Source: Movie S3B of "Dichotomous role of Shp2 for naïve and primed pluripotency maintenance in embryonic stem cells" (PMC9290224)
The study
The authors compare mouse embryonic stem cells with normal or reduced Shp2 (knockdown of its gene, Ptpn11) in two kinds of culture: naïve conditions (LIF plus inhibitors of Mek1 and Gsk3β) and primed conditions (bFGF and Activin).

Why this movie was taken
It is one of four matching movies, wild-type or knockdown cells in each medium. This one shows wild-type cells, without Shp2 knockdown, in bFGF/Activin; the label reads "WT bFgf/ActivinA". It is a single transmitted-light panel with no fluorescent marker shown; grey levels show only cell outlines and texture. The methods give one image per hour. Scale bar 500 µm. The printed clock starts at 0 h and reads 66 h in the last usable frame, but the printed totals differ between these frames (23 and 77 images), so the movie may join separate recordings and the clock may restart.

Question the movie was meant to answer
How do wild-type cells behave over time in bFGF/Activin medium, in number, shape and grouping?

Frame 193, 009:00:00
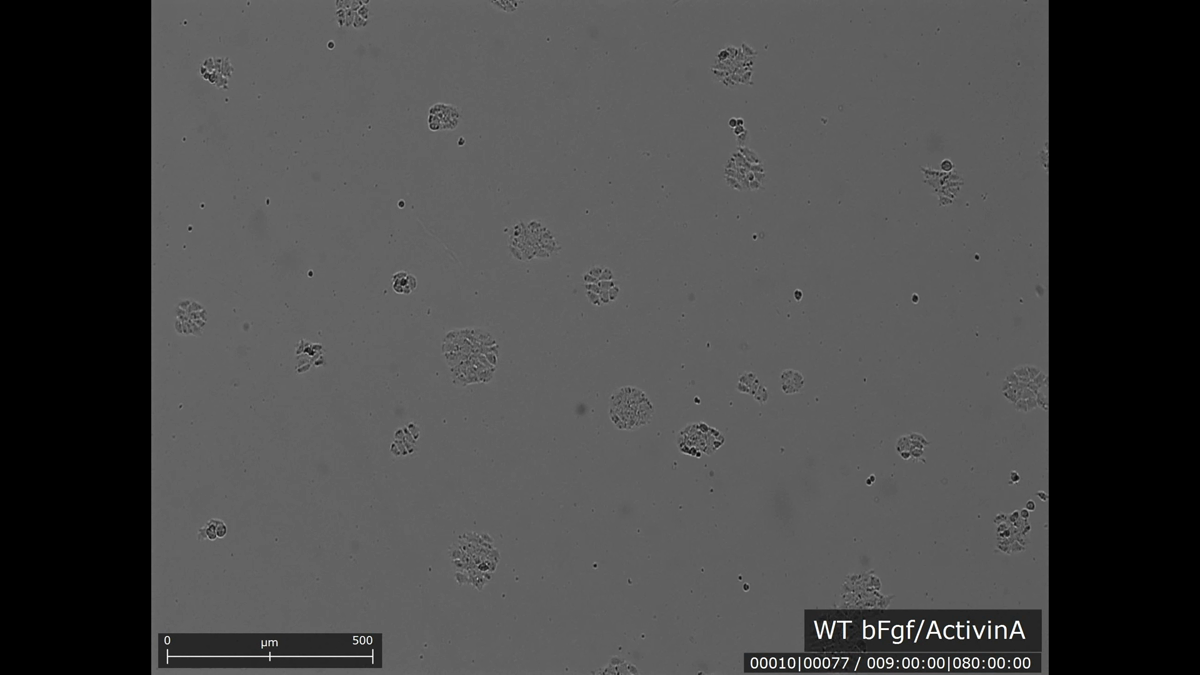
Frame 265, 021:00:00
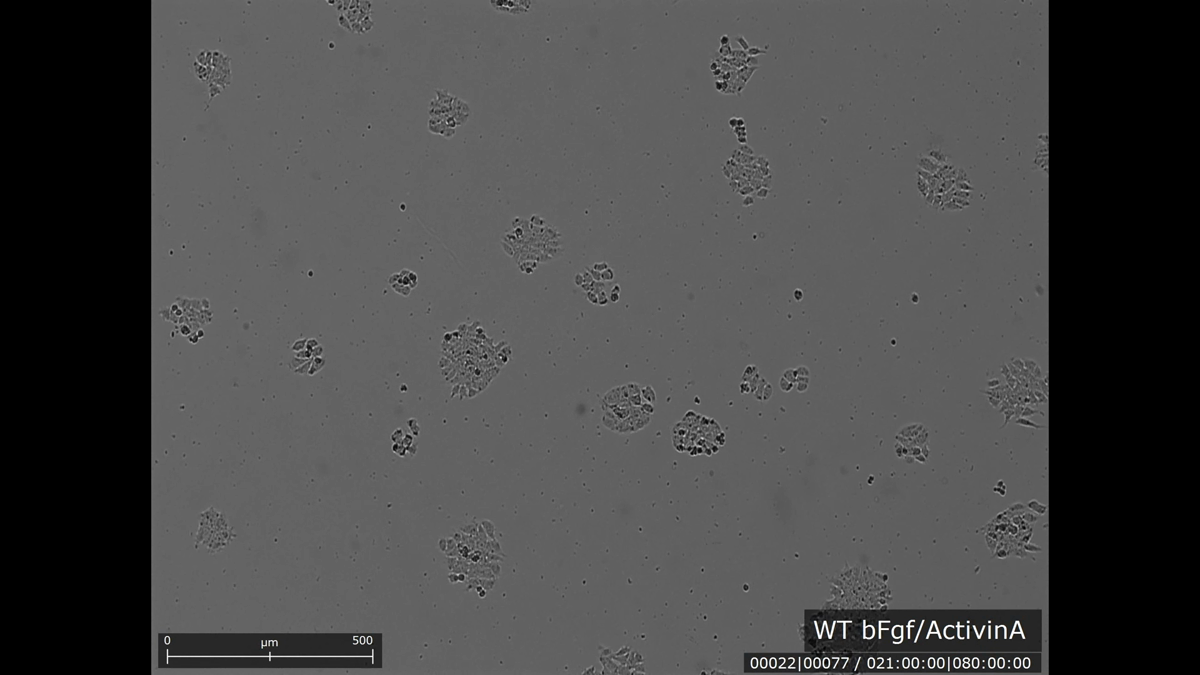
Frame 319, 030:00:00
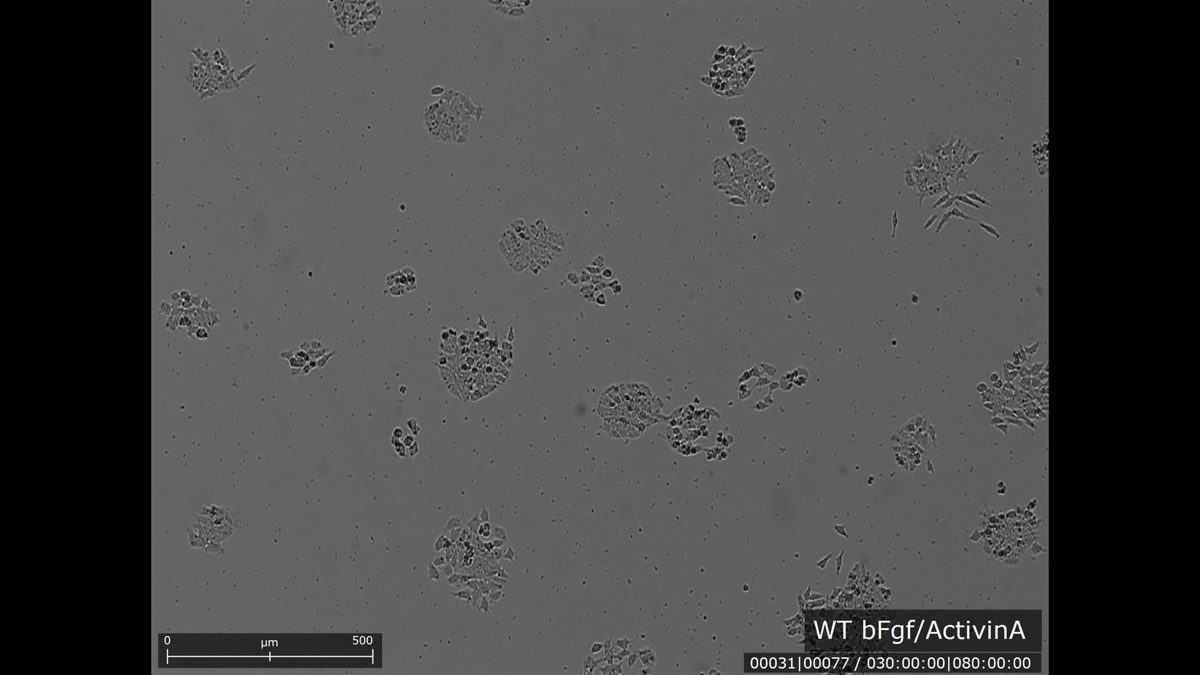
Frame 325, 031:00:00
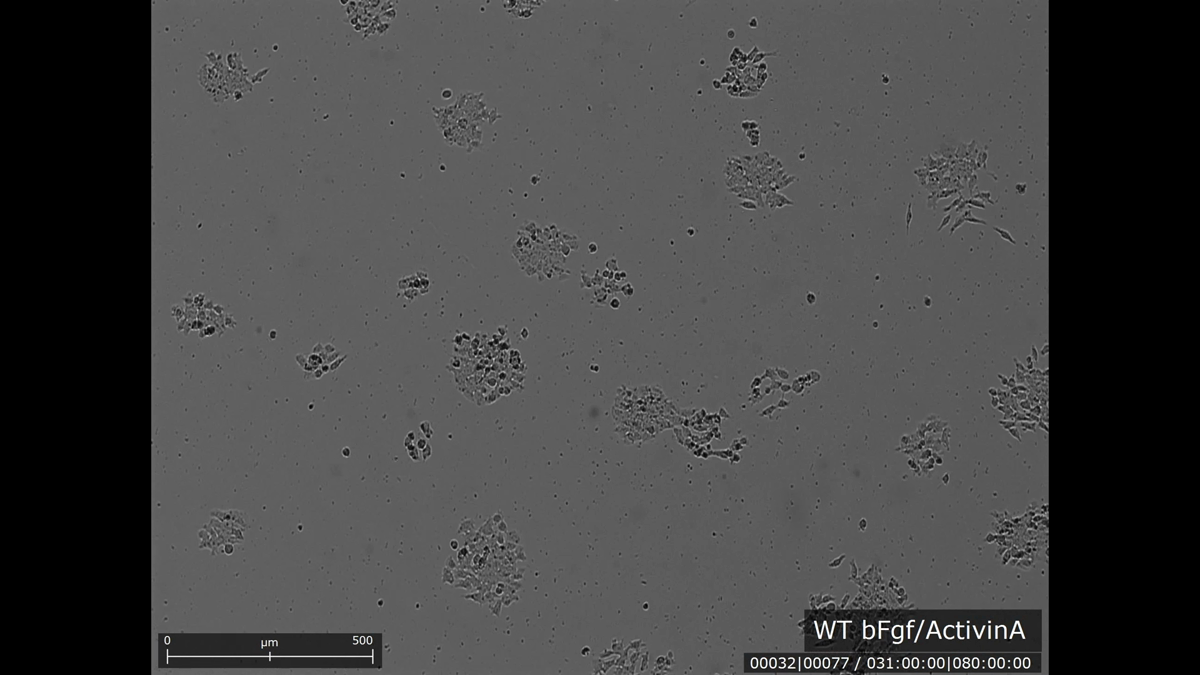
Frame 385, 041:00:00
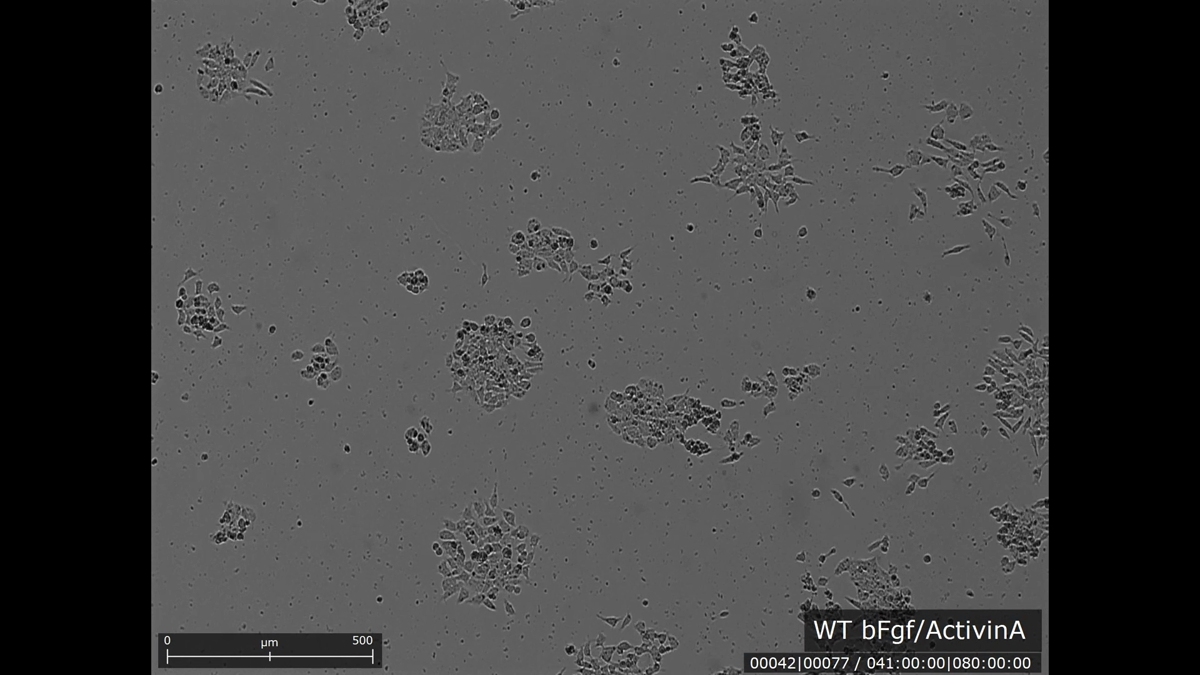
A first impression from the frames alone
Two touching colonies keep different textures for days, and the darker one rounds back out as a dense ball after fusion. Frames: from about 9 h the right colony carries a rim of dark rounded cells, while its neighbour under 100 µm away is a smooth sheet. They join at about 30-33 h, yet a dark, dense right part and a flatter left part stay recognisable through 53-60 h. At 65-66 h the right part rounds into a tight ball set off by a cleft. Established: cell populations that differ in cohesion or cortical tension can stay unmixed or sort apart. Inference: colonies from different founders may carry a lasting adhesion or tension state that fusion and shared medium do not erase, for example lineages at different points between naïve and primed, or an unhealthy lineage. Individual cells were not tracked across the boundary, so the ball's ancestry is probable, not proven.

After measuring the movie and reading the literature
Fused stem-cell colonies stay distinct; one clumps up
In one pair of wild-type mouse stem-cell colonies that joined, a dark dense patch stayed on one side and became a compact ball, but no label tests whether the cells stayed unmixed or carry a lasting difference, and similar clumps form widely in the same dish.

No test here can show that the two colonies stayed unmixed or differ in lineage: the cells carry no label, and the claim rests on one pair.

Wild-type mouse embryonic stem cells in bFGF/Activin leave compact colonies and scatter. In the chosen pair the right colony is darker at 9 h, 0.158 against 0.089 dark pixels. They touch at 29-30 h. A dense patch remains on the right and is a compact body about 80 µm across by 62-63 h, with a cleft at 65-66 h.

Flow run backwards returns 96% of ball points to the right colony, or 73% with 2-pixel hourly jitter. I tested that method on simulated cells with known mixing. It reported 21% when true exchange near the border was 24%, but 3% when it was 10%. So the ball probably comes mainly from the right colony, but exchange of about a tenth would go unseen.

Several measurements go against the stronger wording. The left colony darkens until its mean dark fraction passes the right region's at 53 h. The right colony sheds flat cells and forms two clumps; only 11% of its flow points reach the ball. It absorbed a second founder early, and was never a ball before.

Comparisons also weaken lineage memory. Dense patches rise from 3 to 16 across the field between 41 and 66 h, and one forms in a colony not seen fusing. Darkness at 9 h does not significantly predict later rank (n=17-19), although ranks hold from 20 h to 28-30 h. Of four other movies opened, one gave a partial repeat: a knockdown pair stays distinct, but the flat partner then compacts too. In LIF+2i a contrasting pair becomes uniform within about 7 h. Two movies were too coarse.

The likeliest account, about 60%, is colonies rounding and spreading out of step with limited exchange after contact. Mixed round and spread cells during asynchronous exit are published; linking those states to these cells is inference. Stress or poor attachment (about 25%) is open because there is no death stain.

The paper passages searched and Figs 3 and 5 do not report this; Additional file 1 was unavailable. What is left as new is one pair's time course. Two-colour wild-type cells followed through fusion, then stained for adhesion, fate and death, would decide.

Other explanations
1. Lasting lineage-specific adhesion or tension state with sorting (about 8%). For: 1 of 1 pair keeps its dense side, and the ball traces coarsely to it. Against: the right colony absorbs a second nearby founder; it produces both clumps and scattering cells; early rank does not significantly predict later rank; clumps are common and do not need fusion; the KD flat partner also compacts; the LIF+2i contrast vanishes.
2. Stressed, poorly attached or dying cells (about 25%). For: rounded cells, growing debris, drifting out-of-focus shadows at 56-65 h; clumps become common late. Against: dark cells persist for tens of hours; spindle cells extend from a comparable clump. No death stain, so untested.
3. Imaging artefact (about 5%). For: focus flips at the recording join (bright at frame 115, dark at 121), and the stage jumps 13 px at frame 325. Against: both colonies share every image, and the jump was corrected.
About 2% is left for other causes.

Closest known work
Nearest: PMC7875115 (opened by passages): mouse ESCs 24 h after leaving 2i/LIF are a mixture of round cells (higher membrane tension, higher Nanog) and spread cells. Same: round/spread mixture. Different: N2B27 medium, no colony fusion. Left as new: only the time course of 1 fused wild-type pair.
PMC5399622 (opened): asynchronous exit; about 23% of EpiLC cells keep naïve-level Rex1; no colony texture.
PMC7594744 (opened): sister cells exit at correlated times; no fusion.
PMC7788919 (opened): wild-type and E-cadherin-null ESCs sort in floating aggregates; here both colonies are wild-type and attached.
PMC5537356, PMC6814789 (abstracts only): tension-based boundaries; merging hESC colonies as loss of clonality.

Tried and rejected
Rejected: a pure focus or stage artefact (both colonies share each image; jump corrected). Rejected: mean darkness as a lasting difference (reverses by 53 h). Rejected: fusion as a requirement for clumping. Rejected: flow as proof of no mixing; the simulation shows it missed most of a 10% exchange (3% reported) though it caught a 24% one (21% reported); one run per setting, idealised cells. A check returned no output and is not used; a check flow was not registered across the stage jump and was replaced by a check. The frame-475 right peak is a floating shadow. The largest 'dark' object in a check is the label box. Dense-patch counts in a check depend on one threshold and sometimes split or merge colonies. From 9 h, darkness ranks gave no significant correlation, which may reflect small n.

